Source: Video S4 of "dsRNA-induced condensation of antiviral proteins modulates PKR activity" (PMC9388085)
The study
The authors transfect human A549 lung carcinoma cells with poly(I:C), a synthetic double-stranded RNA (dsRNA), and study where the dsRNA sensor kinase PKR is located in the cell and how this relates to its activation. Active PKR phosphorylates eIF2α and so represses translation.

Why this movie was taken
It appears to belong to a set of live-cell movies (S1–S5) used to compare the two proteins in space and time in single cells. The cells are most likely PKR/RNase L double-knockout A549 expressing GFP-G3BP1 (green; a stress granule marker, used as a readout of translation repression) and mApple-PKR (shown in magenta, inferred from the frames), given 500 ng/mL poly(I:C). One merged panel. The printed clock runs from 15.0 to 42.5 min, probably time after transfection, in 12 frames about 2.5 min apart. The length of the white scale bar is not stated for the movie.

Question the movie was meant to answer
Does the distribution of PKR and of G3BP1 change after dsRNA transfection, when and where in the cell, and how do the two relate in position and timing?

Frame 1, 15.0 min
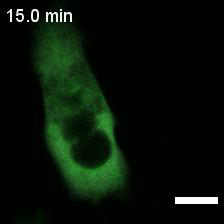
This single A549 lung carcinoma cell is still in its pre-response state: G3BP1 is soluble throughout the cytoplasm, with no stress granules, so this readout gives no sign of translation shutdown at 15 min. G3BP1 is an RNA-binding protein that normally stays dispersed while mRNAs are covered with ribosomes. Its smooth signal surrounds a dark two-lobed area, which is probably the nucleus, though the upper lobe could be a second nucleus or a vacuole. The stronger signal around this area probably reflects thicker cytoplasm rather than condensation.

mApple-PKR forms no clusters. It shows as a dim haze spread through the cytoplasm in nearly constant proportion to G3BP1 and largely missing from the dark bodies, as expected for a dispersed kinase, although some bleed-through from G3BP1 cannot be excluded. From other work, PKR molecules that bind the same dsRNA dimerise and autophosphorylate, then phosphorylate eIF2α. Initiation falls, ribosomes run off, and the exposed mRNA drives G3BP1 to condense. If RNase L is absent, as is likely here, it cannot degrade those mRNAs and so limit granule assembly.

The experiment asks whether poly(I:C) entering the cytosol makes PKR gather at particular sites, and whether G3BP1 condenses before, with or after it, at the same sites or elsewhere. The dsRNA itself is unlabelled, so its arrival can only be inferred.

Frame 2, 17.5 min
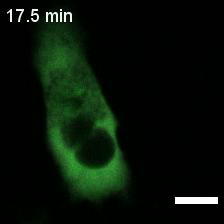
The cell has still not visibly responded at 17.5 min: G3BP1 stays soluble through the cytoplasm and no stress granules have formed, while mApple-PKR shows no clusters. Either too little dsRNA has reached the cytosol, with most perhaps still held in endosomes or transfection complexes, or PKR is already binding it in assemblies too small or dim to see in this merge. A modest fall in initiation could also go unseen, because G3BP1 condenses only once enough ribosome-free mRNA has built up.

The round lobe of the G3BP1-poor area has shifted slightly toward the near cell edge, squeezing the cytoplasm there into a thin strip. This is probably ordinary movement of the nucleus and cytoplasm, or a small focus change, and the altered patch of G3BP1 beside it looks like displaced cytoplasm rather than condensation.

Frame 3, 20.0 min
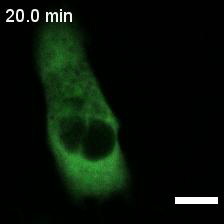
At 20 min this cell is still in its pre-response state: G3BP1 remains soluble with no granules, and mApple-PKR forms no distinct clusters. This means ribosome-free mRNA has not yet built up enough to condense G3BP1 visibly; it does not rule out early dsRNA binding by PKR or a small fall in initiation.

The two G3BP1-poor bodies have moved side by side, and a thin strand of G3BP1-containing cytoplasm now partly separates them. They therefore look more like two distinct compartments than the single two-lobed nucleus I favoured earlier. The rounder one is darker, smooth-edged and mobile, which would fit a fluid-filled vacuole beside the nucleus, but two nuclei remain possible without a DNA or membrane marker. As it moved back, the G3BP1 patch beside it thinned into a narrow rim, supporting the view that the patch was displaced cytoplasm rather than an early granule.

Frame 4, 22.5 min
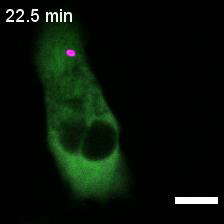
The cell's PKR has now gathered into one compact cluster, the first visible sign of a response. A single intense mApple-PKR focus sits in the cytoplasm of the long arm, well away from the G3BP1-poor bodies, where none was visible at 20 min. The dispersed mApple-PKR around it in the arm has dropped by about a fifth, while G3BP1 there and PKR beyond the nucleus are unchanged. The cluster therefore most likely formed by drawing in PKR from nearby cytoplasm, faster than diffusion could refill it. Such a fast, local build-up probably means dsRNA has reached the cytosol there, perhaps from a ruptured endosome or transfection complex, and that its long strands bind many PKR molecules. The local loss argues against a pre-formed aggregate simply drifting into the imaging plane.

G3BP1 stays soluble, with no granules and no visible enrichment at the focus, so PKR clustering here precedes stress granule assembly and does not depend on a visible one. Crowding on dsRNA should favour dimerisation and autophosphorylation, but the focus reports only location: it could equally hold PKR away from eIF2α. Translation shutdown is not yet evident.

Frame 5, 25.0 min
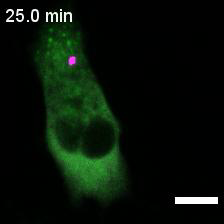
The cell has begun assembling stress granules: several small G3BP1 puncta now dot the far end of the long arm, where G3BP1 was smooth at 22.5 min. They probably mean that initiation has dropped enough for ribosomes to run off and for exposed mRNA to condense G3BP1, within about 2.5 min of the PKR cluster first being seen.

The PKR cluster persists, having moved slightly toward the nucleus. Dispersed PKR in the arm is now about a third below its 20 min level and has begun to fall nearer the nucleus too, so the cluster or its dsRNA still seems to be drawing on the soluble pool. The puncta form apart from the cluster, which shows no clear G3BP1 enrichment, so the two look like separate assemblies, with PKR's visible first.

G3BP1 stays smooth on the opposite side of the nucleus. The arm's end looks sharper now, so focus may help reveal granules there, but it is unlikely to be the whole reason: in five cells from companion movies the first granules also appear on the side holding a PKR cluster. That pattern fits eIF2α phosphorylation rising first near the dsRNA, before the signal spreads through the cell.

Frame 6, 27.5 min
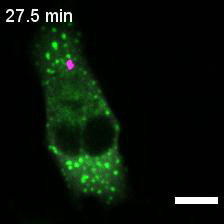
The cell has now committed to stress granule assembly throughout its cytoplasm. G3BP1 granules fill the side of the nucleus opposite the PKR cluster, smooth at 25 min, and line both cell edges, while those in the arm's end have grown. Diffuse G3BP1 between them has dimmed by about a fifth while the cell's total signal is steady, consistent with a soluble pool condensing rather than new protein being made. Some granules are paired or elongated, perhaps fusing. This abrupt spread fits a threshold: phosphorylated eIF2α blocks eIF2B, initiation drops, and ribosome-free mRNA crosses the level at which it condenses with G3BP1.

Only one PKR cluster is visible, with a more irregular outline but no clear growth, so it may already be close to full. Granules far from it show that the inhibitory signal is now cell-wide, carried by diffusing phospho-eIF2α or by active PKR in the dispersed pool, which remains visible as a haze. The one-sided phase therefore lasted only about one frame interval. A granule lies beside the cluster, but the two remain distinct.

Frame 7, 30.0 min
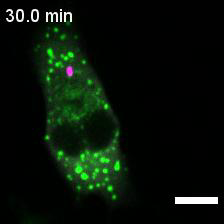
The cell has moved from nucleating stress granules to coarsening them. On the side of the nucleus opposite the PKR cluster, the many small, crowded G3BP1 puncta have given way to fewer, larger, brighter granules with clearer cytoplasm between them. Soluble G3BP1 is probably still condensing as mRNAs lose their ribosomes, while neighbouring granules fuse. Paired and elongated granules suggest fusion, but 2.5 min sampling does not capture a merger. Continued growth implies that initiation remains repressed. The zone between the cluster and the nucleus keeps a smoother, mesh-like G3BP1 signal with few granules, perhaps because organelles crowd it.

PKR still forms one visible cluster, which has moved a little further toward the nucleus and is now a single oval; the two lobes may have merged or simply turned. The nearby granules have not followed it, so their earlier closeness was probably chance rather than tethering. PKR shows no visible recruitment to the growing granules, which strengthens the case for separate assemblies.

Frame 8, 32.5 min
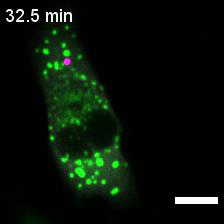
The cell's stress granules are coarsening largely by fusion. Opposite the PKR cluster, two adjacent large G3BP1 granules have become a single elongated body, a nearby touching pair now looks like one round granule, and a third, stretched granule has rounded up. This is how liquid-like condensates behave as surface tension relaxes them, although 2.5 min sampling cannot exclude a change of focus or small granules shrinking while large ones grow. The once smooth zone between the cluster and the nucleus now has small puncta, so condensation probably just lagged there.

The PKR cluster has moved back toward the end of the arm, so its earlier approach to the nucleus was not steady inward transport. It is now compact and round, perhaps relaxed or turned end-on, and touches a large granule without visibly mixing with it. Faint mApple haze between granules, now easier to see as soluble G3BP1 falls, suggests much PKR may remain dispersed and could be the pool acting cell-wide.

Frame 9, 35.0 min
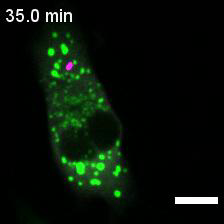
The cell's stress granules keep fusing, now at both ends. In the arm's end, the large G3BP1 granule that touched the PKR cluster has apparently joined its outer neighbour as one elongated body. Opposite, a row of three granules has been replaced by a dumbbell, and the largest granule has probably absorbed the one beside it. Another elongated granule has rounded up, so these condensates still relax like liquids within minutes.

The PKR cluster has separated from that granule and regained its oval shape, so its round outline at 32.5 min was more likely an end-on view than relaxation. Granules merge with each other, whereas contact with PKR left no visible mixing. The two assemblies therefore probably have different compositions and binding partners, dsRNA for PKR and exposed mRNA for G3BP1.

Between cluster and nucleus, granules remain small, so delayed condensation alone may not explain this zone; crowding by organelles could be limiting their encounters. Persistent granules suggest translation initiation remains repressed.

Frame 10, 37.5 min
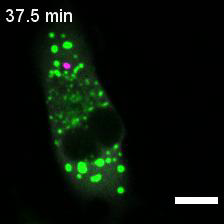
The cell's stress granules continue to consolidate. Opposite the PKR cluster, an irregular group of G3BP1 granules at the cell edge has become one round body, and the small granules between the largest ones are mostly gone, probably absorbed, although some could have dissolved or left focus. The dumbbell is thicker but still two-lobed, so relaxation is not equally quick everywhere: larger condensates take longer to round up, and bound mRNA may make them viscous.

Between cluster and nucleus, the hazy G3BP1 mesh is resolving into more distinct puncta that remain small, which fits continued local condensation with limited fusion. Two puncta near the rounder G3BP1-poor body are stretched, perhaps squeezed or caught while moving.

The PKR cluster remains single and compact. Nearby granules have rearranged, including a new beaded chain on one side, without visible G3BP1 entering it or PKR entering them. Their separation therefore persists during active granule remodelling, while translation probably stays repressed.

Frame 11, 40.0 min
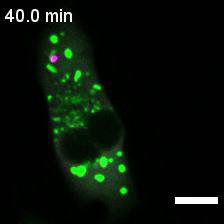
The cell is still merging its stress granules rather than dissolving them, so translation initiation probably remains repressed. Opposite the PKR cluster, the two large G3BP1 granules nearest one edge now join as a lopsided body still caught short of rounding, while the dumbbell has relaxed to a single oval. That supports slow, viscous relaxation over a permanently stuck pair. In the arm, the beaded chain has shortened into one thick body and the irregular group near the edge has become a smooth rod. One large granule now sits at the arm's end, either from a merger or because a granule has moved outward. Between cluster and nucleus, granules stay small and crowded, consistent with hindered encounters there.

The PKR cluster has moved sideways toward the cell edge and toward the arm's end, so it remains mobile without steady transport toward the nucleus. It now abuts a dim G3BP1 granule, and its rim is paler, but this slight overlap may reflect contact or movement between channel exposures. Its core shows no clear G3BP1 enrichment.

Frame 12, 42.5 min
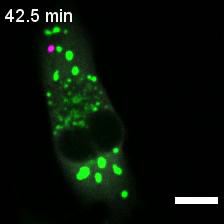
At the end of the movie the cell still holds its stress granules, so translation initiation probably remains repressed. Opposite the PKR cluster, the lopsided G3BP1 body has become more compact, and the central granule has lost its small satellites, probably by absorbing them. In the arm, the thick body has relaxed to an oval. The single large granule at the arm's end is replaced by two bridged lobes, either two granules meeting or two that had overlapped. Granules between cluster and nucleus remain small.

The PKR cluster has moved further toward the arm's end, and a G3BP1 granule, probably the one it abutted, now lies beside it across a narrow gap in which both signals drop. The paler rim at 40 min therefore probably reflected contact or exposure timing, not mixing.

In this cell, PKR visibly clustered about 2.5 min before G3BP1 condensed, as dispersed PKR fell around it, and the cluster stayed separate for 20 min. That order fits PKR acting upstream, but cannot show whether the cluster activates PKR or sequesters it.

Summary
Cytosolic dsRNA is sensed by PKR. From other work, PKR molecules sharing one dsRNA activate each other and phosphorylate eIF2α; initiation falls, ribosomes run off, and the exposed mRNA condenses with G3BP1 into stress granules. After poly(I:C), A549 cells lacking RNase L form such granules, but cells also lacking PKR do not (PMC7008361). In this cell, G3BP1 was soluble and PKR a dim cytoplasmic haze from 15 to 20 min. At 22.5 min one bright mApple-PKR cluster appeared in the long arm, probably on dsRNA newly exposed to the cytosol, while dispersed PKR in the arm fell by about a fifth, and by a third at 25 min, with G3BP1 there almost unchanged. G3BP1 puncta dotted the arm's end at 25 min and were widespread by 27.5 min, so the inhibitory signal became cell-wide within about one frame. Soluble G3BP1 beyond the nucleus halved by 30 min and then changed little, so later coarsening there was mostly redistribution, apparently by fusion, into fewer, slowly rounding bodies. Granules between cluster and nucleus stayed small. The cluster wandered and at times touched granules, but remained separate. Granules persisted to 42.5 min, so translation probably stayed repressed; neither translation nor PKR activation was measured.

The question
Partly answered. Both distributions change. PKR goes from a haze (20 min) to one cytoplasmic cluster plus a reduced haze (22.5 min), and G3BP1 from smooth (22.5 min) to a few puncta (25 min) to granules through the cytoplasm (27.5 min). PKR clustering is seen first, by about one frame. In five cells from companion movies the order is the same, with delays from about 2.5 to about 10 min, and the first granules form on the side holding a cluster. The assemblies are distinct: at 30, 35 and 42.5 min the cluster lacks clear G3BP1 enrichment, and contacts at 32.5 and 40 min were followed by separation. Order and side fit PKR acting upstream from near the dsRNA, but unlabelled dsRNA and no activity reporter leave cause open, as well as whether clustering activates PKR or sequesters it. In H4 cells, PKR clusters exclude eIF2α and disrupting them raises its phosphorylation (PMC9086502), which favours a buffering role.

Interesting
1. Granules between cluster and nucleus stay small while those on the nucleus's other side coarsen. Organelles may hinder encounters there. The difference is clear, the cause a guess. In other cells, loss of microtubules keeps stress granules small (PMC3132543). Label ER, mitochondria and microtubules, and track granules in 3D.

2. The PKR cluster appears within one frame interval as PKR drains from the surrounding arm, then does not grow; its signal ends about a third lower, from loss, bleaching or focus. One dsRNA release event might recruit local PKR until its binding sites fill, with dispersed PKR or phospho-eIF2α carrying the signal onward. Fairly sure of the local drain, which also shows near clusters in two companion cells; unsure of the reason for the plateau, since in another cell the cluster grows for 20 min or more and some cells gain second clusters. Use labelled poly(I:C), faster volumetric imaging, photobleaching and phospho-PKR staining.

3. Granules start on the cluster's side. Here the lead lasts about one frame, but in one companion cell granules stay largely on that side for ten minutes or more. Local phospho-eIF2α or local active PKR spreading at different rates could explain this. Fairly sure of the pattern, unsure of the carrier. Release dsRNA at a chosen site and image an eIF2α phosphorylation or translation reporter.

